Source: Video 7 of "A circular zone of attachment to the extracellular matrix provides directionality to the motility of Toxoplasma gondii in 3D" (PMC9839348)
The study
The authors embed Toxoplasma gondii tachyzoites in 3D gels, film them as they move, and use 3D traction force mapping to measure how the surrounding matrix is displaced, in order to test ideas about how the parasite generates motion.

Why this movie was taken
It is an example of the force mapping with wild-type parasites. Tachyzoites expressing tdTomato (shown here in white/grey) are in a fibrin gel made with Alexa Fluor 647-labelled fibrinogen; the fibrin signal itself does not appear to be displayed. The overlaid arrows are x-y displacements of the fibrin calculated between consecutive image volumes: arrow size gives relative magnitude (enlarged for display) and colour gives direction (the colour wheel is not in the frame). Small arrows across the field can be background; x-y displacements below about 28-31 nm are treated as noise. Single panel, apparently one z level, widefield 60x. Volumes were taken about 1.6 s apart for 96 s in total; no clock is printed and how movie frames map to volumes is unsure. The field is probably about 84 µm wide; no scale bar. The caption refers to one moving parasite, which is not marked.

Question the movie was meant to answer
Is the matrix displaced around a moving parasite, and if so where, when and in what direction?

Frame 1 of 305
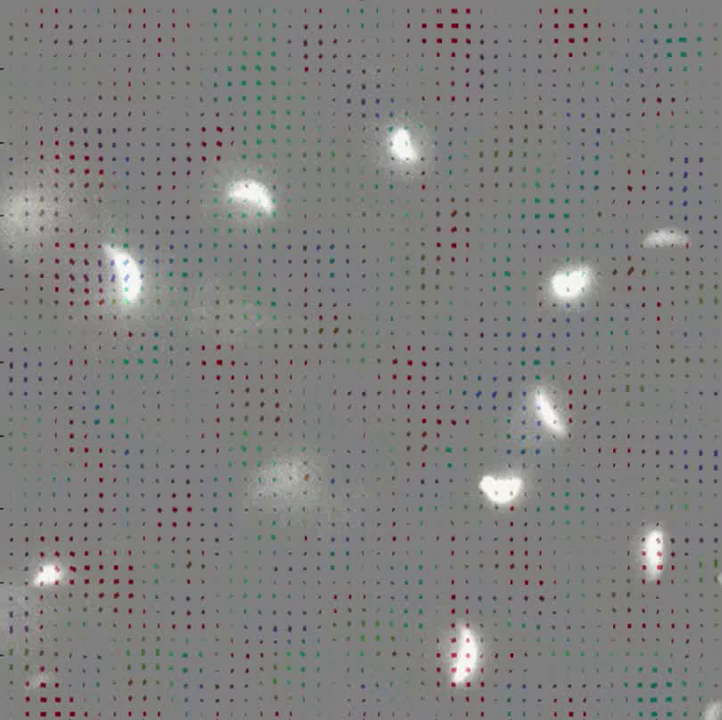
Toxoplasma tachyzoites, single cells that must move through tissue to reach and invade host cells, are embedded here in a fibrin mesh that stands in for extracellular matrix. About ten tdTomato-filled parasites lie near this focal plane. Several show the curved crescent, roughly 7 µm long, that the cortical microtubules maintain, while shorter profiles are probably cells tilted to the plane and the hazy ones lie above or below it.

From other work, tachyzoites have no cilia and do not crawl by changing shape. In the standard model, myosin A, anchored beneath the plasma membrane, drives actin filaments rearward. Those filaments are coupled to secreted surface adhesins such as MIC2, so the parasite glides forward, usually along a corkscrew path in 3D. Any such traction must be balanced by the matrix, so fibrin displacement should reveal where and in which direction a parasite pulls or pushes.

At this moment the gel is mechanically quiet. The displacement arrows are tiny everywhere, and their small same-direction patches occur in empty fibrin as well as over parasites, as expected of measurement noise. No parasite is detectably deforming its surroundings. One frame cannot show which cells are motile, so this serves as the baseline.

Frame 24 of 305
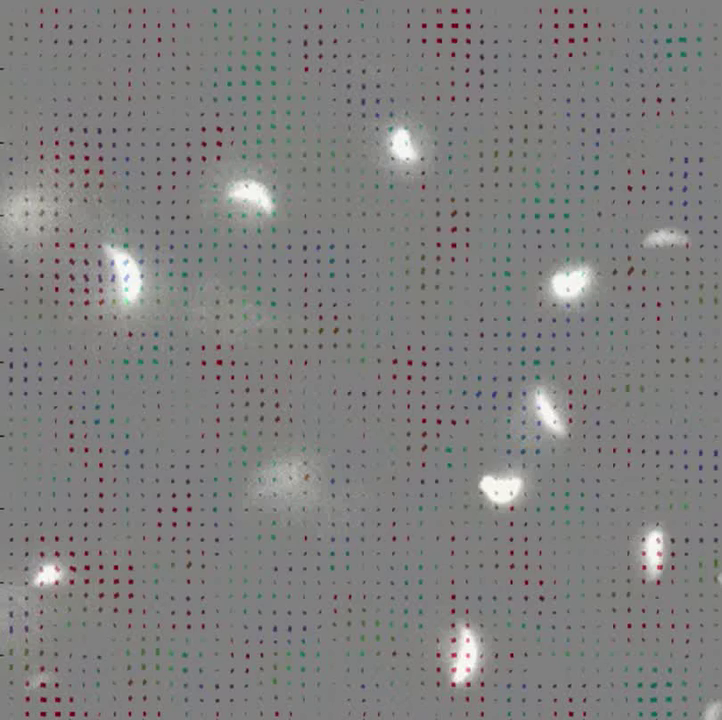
Neither the parasites nor the fibrin changes detectably over this interval. Every tachyzoite keeps its position, tilt and outline, and no displacement above the background has appeared beside any of them.

This does not show that the parasites are resting. The small background arrows are the same, point for point, as in the baseline, whereas measurement noise should differ with each new pair of volumes. The movie is therefore probably still holding a single time point, with little or no real time elapsed. Paused cells and cells about to glide would look the same here, so which parasites are motile, and whether the quiet gel reflects idle motors or adhesins not yet engaged with fibrin, remains open.

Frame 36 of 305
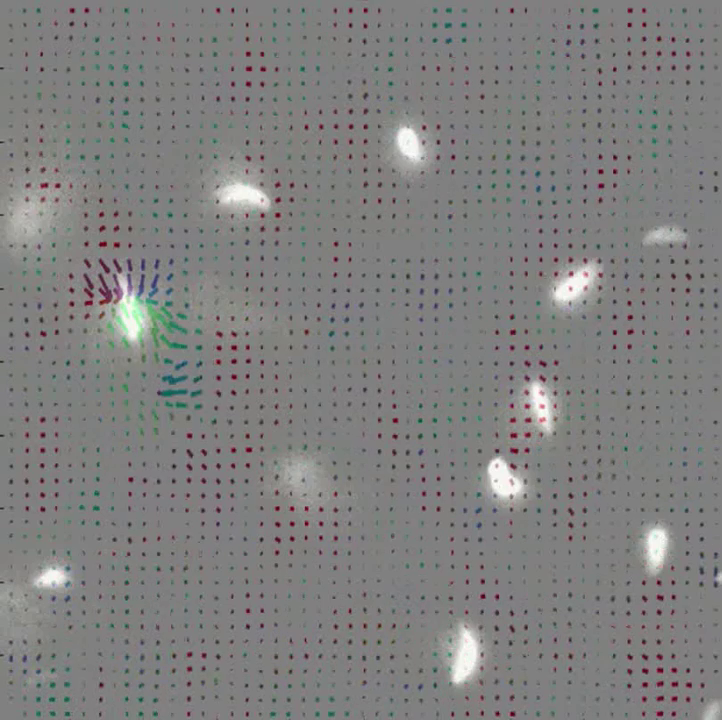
One tachyzoite, the crescent nearest the hazy out-of-focus cell, has begun gliding and is pulling on the fibrin. It has advanced about 4 µm, roughly half a body length, along its long axis, and only beside it do displacements rise well above background. Fibrin behind it moves forward and fibrin alongside and ahead moves back, so the vectors converge on the parasite just ahead of where its trailing part narrows. The study's 3D map of this same time point shows fibrin above and below moving toward the cell too. A cell simply ploughing forward would push fibrin outward ahead of it. Pulling in from all sides instead suggests adhesins gripping fibrin, probably around a narrow zone through which actomyosin draws the body. A second patch off the leading end moves sideways toward the line of travel, perhaps through connected fibres.

Several other parasites have tilted or turned without detectable matrix displacement, so reorienting seems to need little traction, or forces below the noise.

The background pattern has now changed, supporting the earlier reading that the movie was holding one time point.

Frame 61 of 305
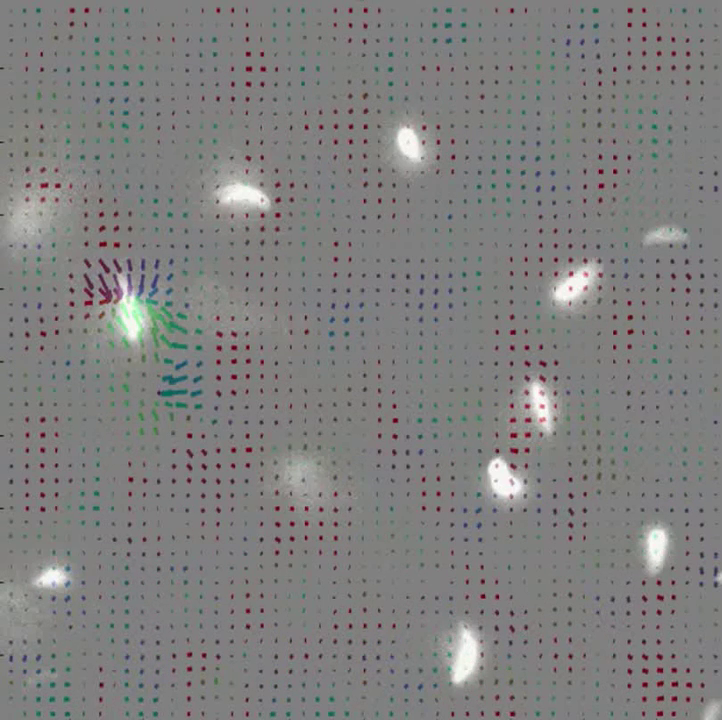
Neither the gliding tachyzoite nor its neighbours move detectably over this interval, and the fibrin displacements stay the same, including the weak background pattern that should vary between measurements. The movie is therefore probably holding another single time point. The parasite's lack of advance is not evidence of a stall, and the unchanged inward displacement is not evidence of a sustained pull.

The held pattern does show how local the deformation is. Strong displacements reach roughly one body length from this parasite, while fibrin around the other in-focus cells stays near background. That fits force passing through surface contacts into nearby fibres, rather than the whole gel drifting. Because each arrow covers only one step between volumes, this time point cannot show whether the fibrin will spring back once the parasite passes or stay displaced, nor whether the pulling zone stays fixed in the gel as the body moves through it.

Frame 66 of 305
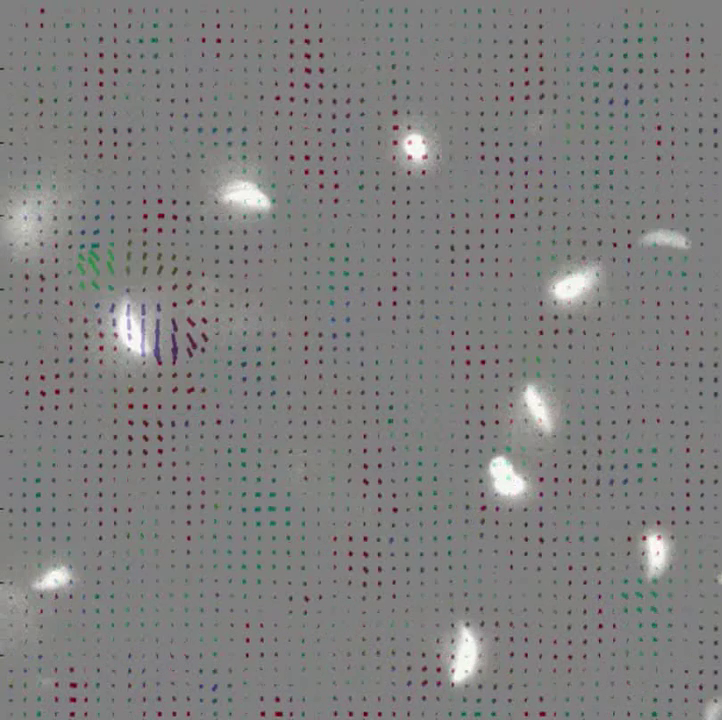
The fibrin around the gliding tachyzoite is now moving opposite to its earlier inward pull. The parasite has advanced another 2-3 µm along its axis. Fibrin behind it, previously drawn forward, now moves backward, while fibrin over the body and along one flank, previously drawn back, moves forward. The sideways patch off the leading end has faded. The simplest reading is that the adhesins have let go, or the parasite has passed the pulling zone, so stretched fibres recoil elastically. The forward motion beside the body could also include drag from the advancing cell, and the weaker return behind it leaves open whether recovery is complete. The pull therefore looks transient rather than continuous.

Elsewhere, one parasite has turned nearly end-on and a hazy one has largely left view, probably by moving in depth, both without clear fibrin displacement in this plane. Traction on fibrin above or below could be missed here.

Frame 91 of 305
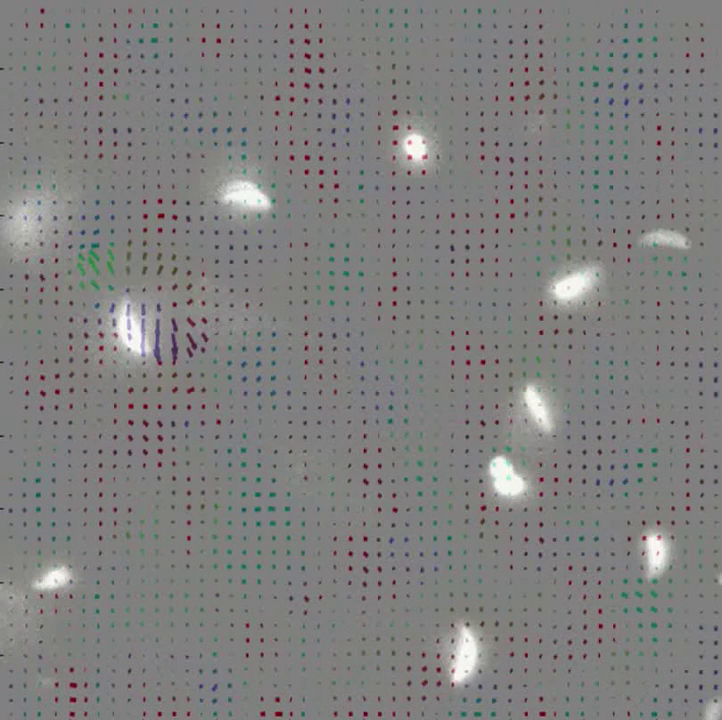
No parasite moves detectably over this interval, and the strong fibrin displacements around the gliding tachyzoite are unchanged, so the movie is probably holding the same time point again. The steady pattern therefore cannot show that recoil is continuing, or that the parasite has paused.

The held pattern does show that the matrix response is lopsided. Fibrin over the body and out to about one body length on one flank moves forward, while fibrin on the opposite flank stays near background. A body pushing evenly through the gel should drag fibrin on both sides, so the parasite's mechanical connection to the mesh is probably uneven. Adhesins may have gripped mainly on one side, which would suit a curved cell that, in other 3D work, follows a corkscrew path. Uneven fibre density, or contacts above or below this plane, could produce the same asymmetry.

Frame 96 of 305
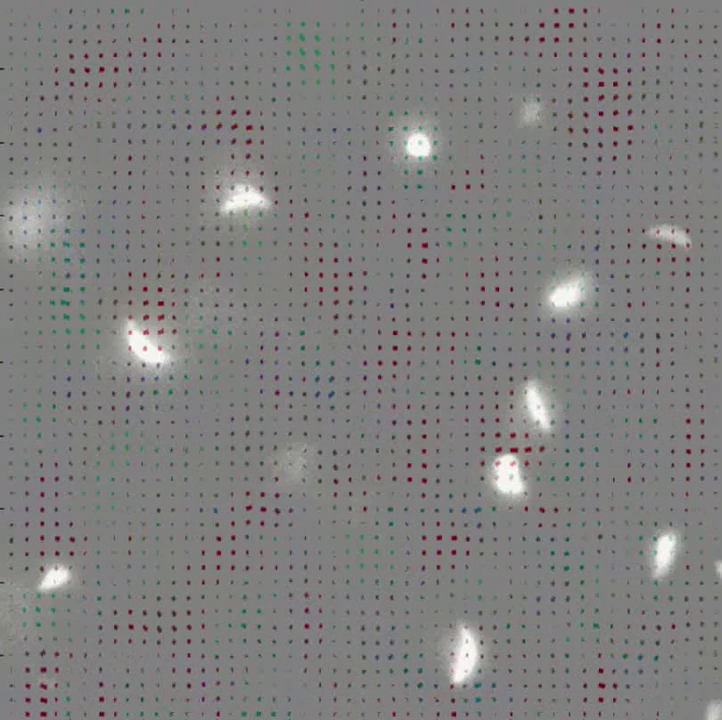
The gliding tachyzoite keeps moving, but the fibrin around it has gone quiet. Its body has advanced another 2-3 µm and swung its leading end toward the flank where fibrin had moved, yet displacements beside it have dropped to background. The strong pull and reversal were therefore a brief episode, not a constant accompaniment to gliding.

A cell this small in a viscous gel cannot coast on momentum, so the myosin motor is probably still supplying thrust through contacts that deform fibrin too little to detect. Fibrin may also have moved and recovered between volumes, or moved mainly in depth. Because arrows show only step-to-step change, fibrin held steadily under strain would look quiet too, so complete elastic recovery is not proven.

Two hazy parasites have come closer to focus and several others have shifted or tilted, also without clear in-plane displacement. This strengthens the idea that movement often needs only weak traction, with large pulls probably reserved for particular moments, such as passing through a tight spot in the mesh.

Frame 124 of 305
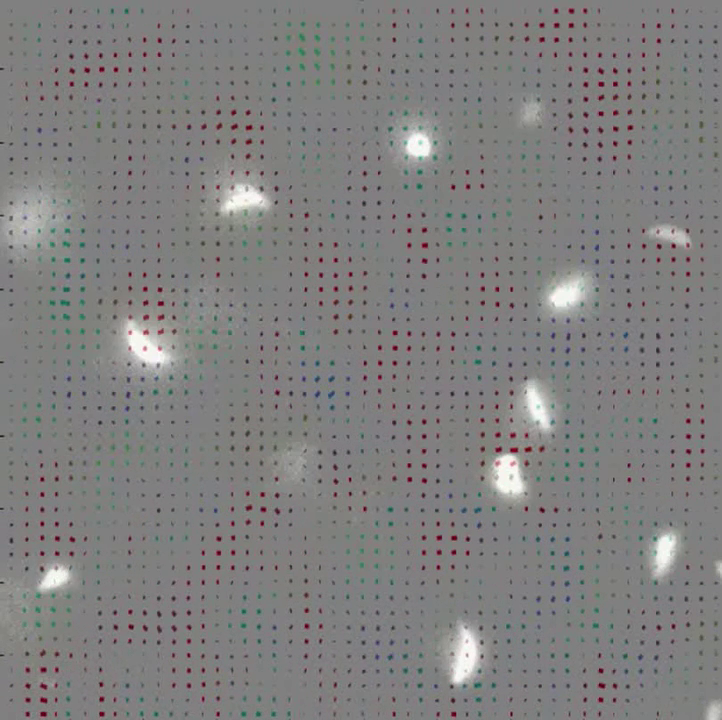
Neither the parasites nor the fibrin changes detectably over this interval. The gliding tachyzoite keeps its position and tilt, and even the weak background displacements persist, so the movie is probably holding one time point again. The quiet fibrin is therefore a single measurement, not evidence of a lasting pause in traction.

The held pattern does test whether two close neighbours are tugging on shared fibres. Fibrin between the paired in-focus parasites shows a small patch of same-direction displacement, but equally large patches lie in empty gel, so it cannot be assigned to either cell.

The repeated holds also suggest that the glider's advances, about 4 µm and then 2-3 µm each, are single steps. If those steps are consecutive volumes 1.6 s apart, which is unconfirmed, it moves at roughly 1-3 µm/s. That is fast for a tachyzoite: in Matrigel the mean is about 0.6 µm/s and the maximum about 2 µm/s (PMC3906025). A pull and recoil could then occupy only a few seconds.

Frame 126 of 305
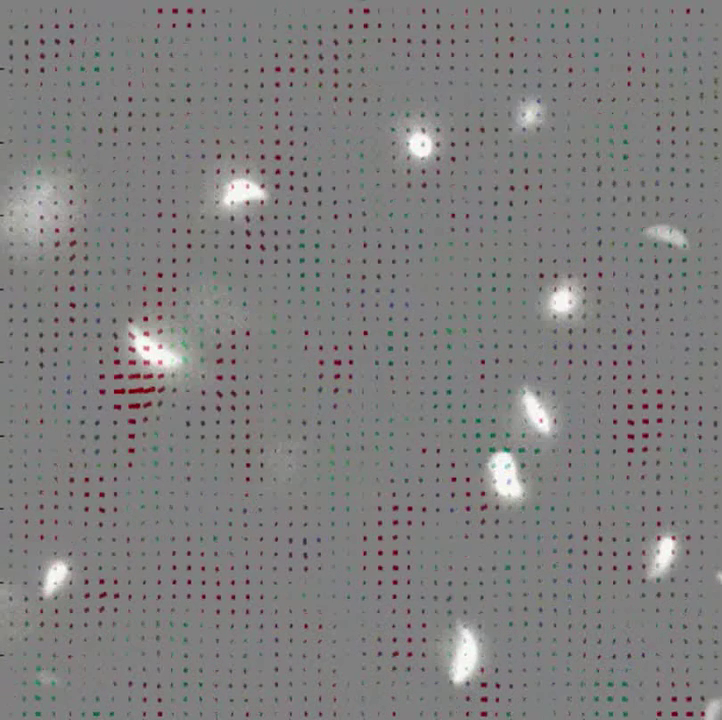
The gliding tachyzoite has begun to pull on the fibrin again, so its traction on the matrix is intermittent rather than limited to the first pull and recoil. One end has moved about 1-2 µm further while the other has hardly shifted, and its profile is straighter and longer. That fits a curved cell rolling or tilting as it glides better than simple translation.

Strong displacements lie on one flank, within about half a body length of the body. Fibrin there moves forward and in toward the parasite, at roughly 45 degrees to its long axis, whereas the opposite flank stays near background. The mechanical link to the mesh is therefore lopsided again. Adhesins probably grip fibres on that side and draw them in, and rolling or drag from the advancing surface could add to the forward part. A body sweeping sideways against the fibres should push them away instead.

Other parasites turn or change focus without comparable displacement, again suggesting that reorienting needs little in-plane traction.

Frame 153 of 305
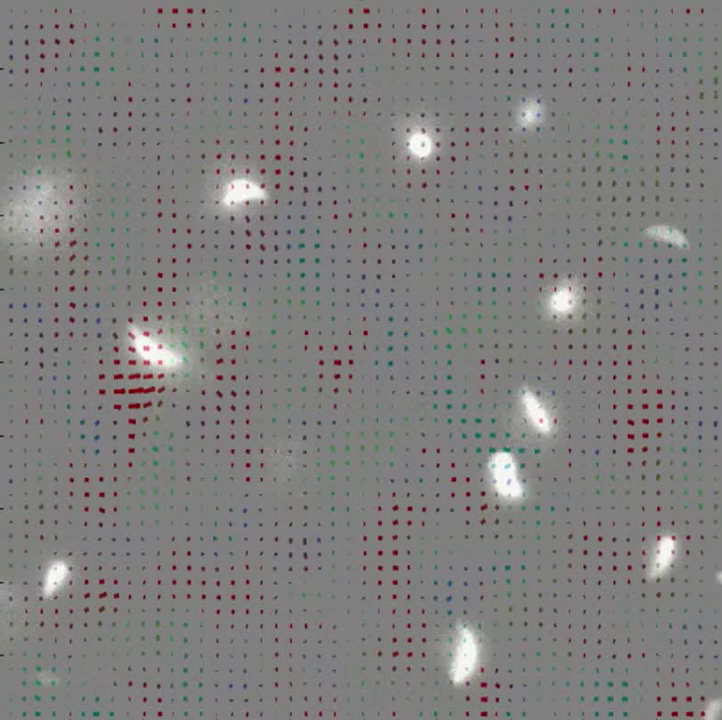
Neither the gliding tachyzoite nor its neighbours move detectably over this interval, and both the strong fibrin displacements and the weak background pattern persist. The movie is probably holding one time point again, so this is not evidence of a sustained pull or a stalled parasite.

The held pattern shows that fibrin beside the glider moves as a coherent patch a few micrometres across. Its vectors are nearly parallel, forward and inward on one flank, whereas in the first pull they converged on the parasite from both ends. Neighbouring fibres are therefore probably being drawn together on that flank, by adhesins gripping there or by the moving surface dragging them along, and this plane shows no clear sign of a ring-like pulling zone. Recoil fits less well, because it should carry fibrin away from the parasite, but inward return after an unseen outward push between volumes cannot be ruled out.

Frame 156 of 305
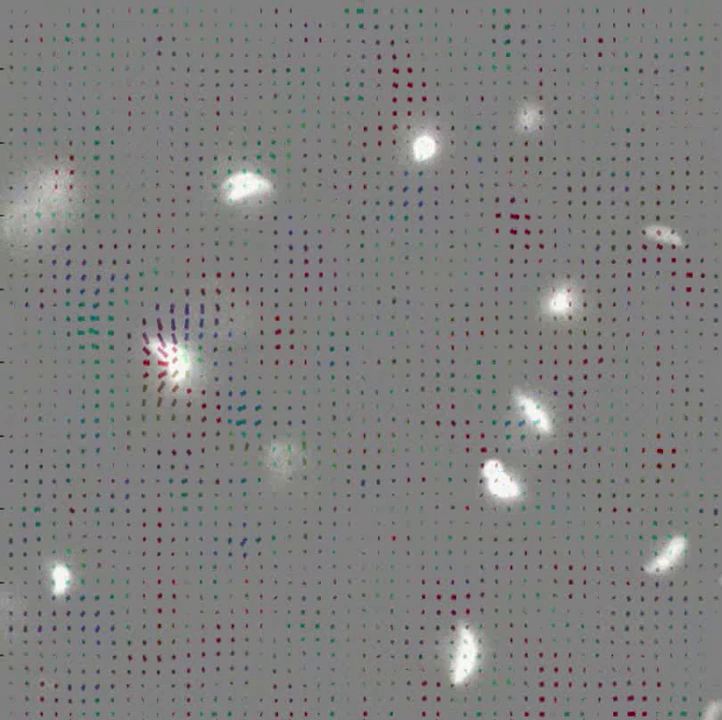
The gliding tachyzoite now draws fibrin inward from several sides, much as in its first pull. It has advanced another 2-3 µm, and its profile is shorter and blurrier, so it is probably pitching into depth. Strong displacements surround its trailing half, from one flank, around the rear and onto the other flank, all pointing in toward the body and meeting near its middle. A weaker patch off the leading end is no clearer than patches in empty gel.

This geometry revives the ring-like grip that the one-sided patch had weakened: adhesins could hold fibres around a narrow zone while actomyosin drives the body through. A tilting cell vacating space could also let fibrin close in behind it, but outward recoil does not fit these directions. The rapid change in pattern again suggests episodic traction.

Other parasites turn or shift, and one shows a notched profile, without comparable displacement, so a narrowed outline alone does not reveal a pull.

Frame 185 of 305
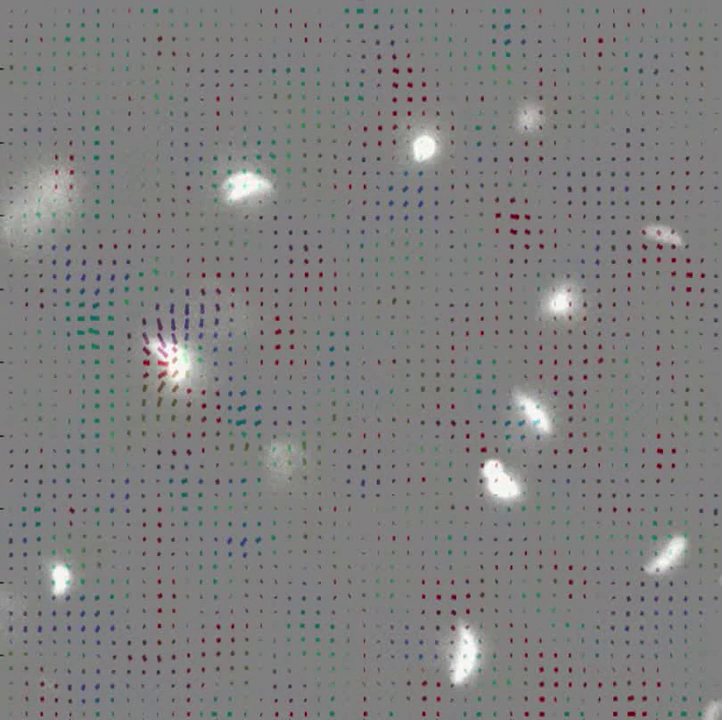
Neither the gliding tachyzoite nor its neighbours move detectably, and the fibrin displacements around it persist along with the weak background pattern. The movie is probably holding one time point again, so this is neither a stall nor a sustained pull.

The held pattern does show that fibrin direction turns progressively around the glider's trailing half, with roughly opposing motion on its two flanks. A body merely dragging fibrin along would move it mostly one way, so inward pulling through a ring-like grip fits better. The patch off the leading end is no stronger than patches in empty gel and is weak evidence for pulling from ahead.

Changes have come about every 30 movie frames, implying only about ten time points. If these span the full 96 s, steps are nearer 10 s, and the glider's speed would fall to about 0.2-0.4 µm/s, somewhat below the Matrigel mean.

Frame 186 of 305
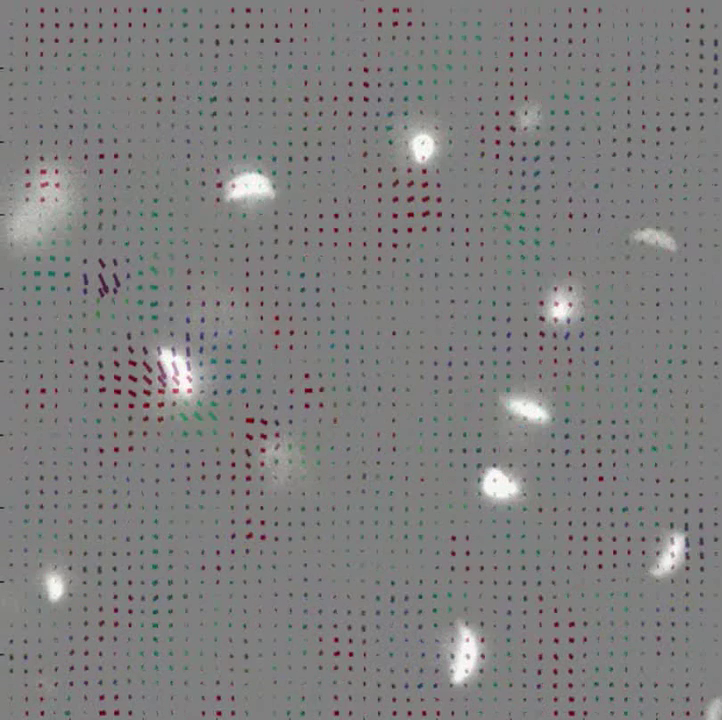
The glider is still pulling fibrin inward, but the centre of pull has moved forward by about 4 µm. Its body has advanced only 1-2 µm and looks sharper, so it has pitched back toward the focal plane. Displacements still meet on it: strong on the rear and one flank, weaker on the other, with fibrin off the leading end now clearly opposing that behind. They converge in the leading half rather than near the middle.

After the first pull, the vectors reversed by the next time point; here fibrin at the rear and on the stronger flank keeps the same sense, so this episode is more prolonged. A single grip fixed in the gel would slide rearward along the body, so a forward shift suggests a new grip engaging nearer the apical end, though tilting could shift the apparent centre.

A compact strong patch about two body lengths behind moves toward the glider. It lies where the first pull also drew fibrin forward, so it may be tugged through linked fibres rather than released; the nearby hazy parasite is another possible source. Other cells reorient without comparable displacement.

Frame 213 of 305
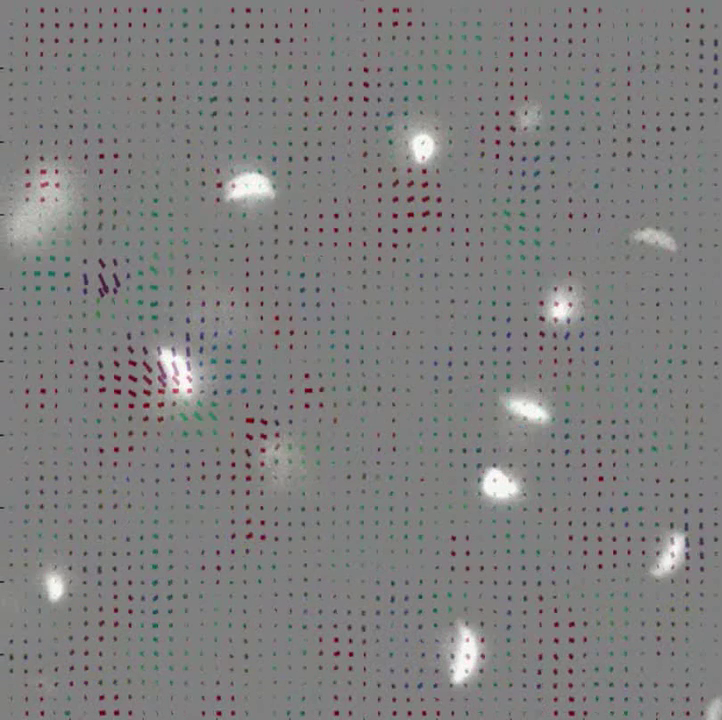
Neither the gliding tachyzoite nor its neighbours move detectably, and both the fibrin displacements and the weak background pattern persist. The movie is probably holding one time point again, so this adds no evidence that the pull is sustained.

The held pattern helps with the strong patch about two body lengths behind the glider. The fibrin between them is near background, so the patch is unlikely to be force spreading evenly back from the glider within this plane. It points toward the glider and lies beside the place the parasite started from. Late recoil of fibres strained by the first pull should move them away, as they did in the first reversal, so recoil does not fit. Force carried along a few taut fibres or out of plane, the hazy parasite, or a local tracking error would.

The hazy parasite ahead of the glider has weak, differently directed displacements on its two sides, perhaps traction from a cell mostly out of focus. These barely exceed patches in empty gel, so only the glider clearly deforms the matrix here.

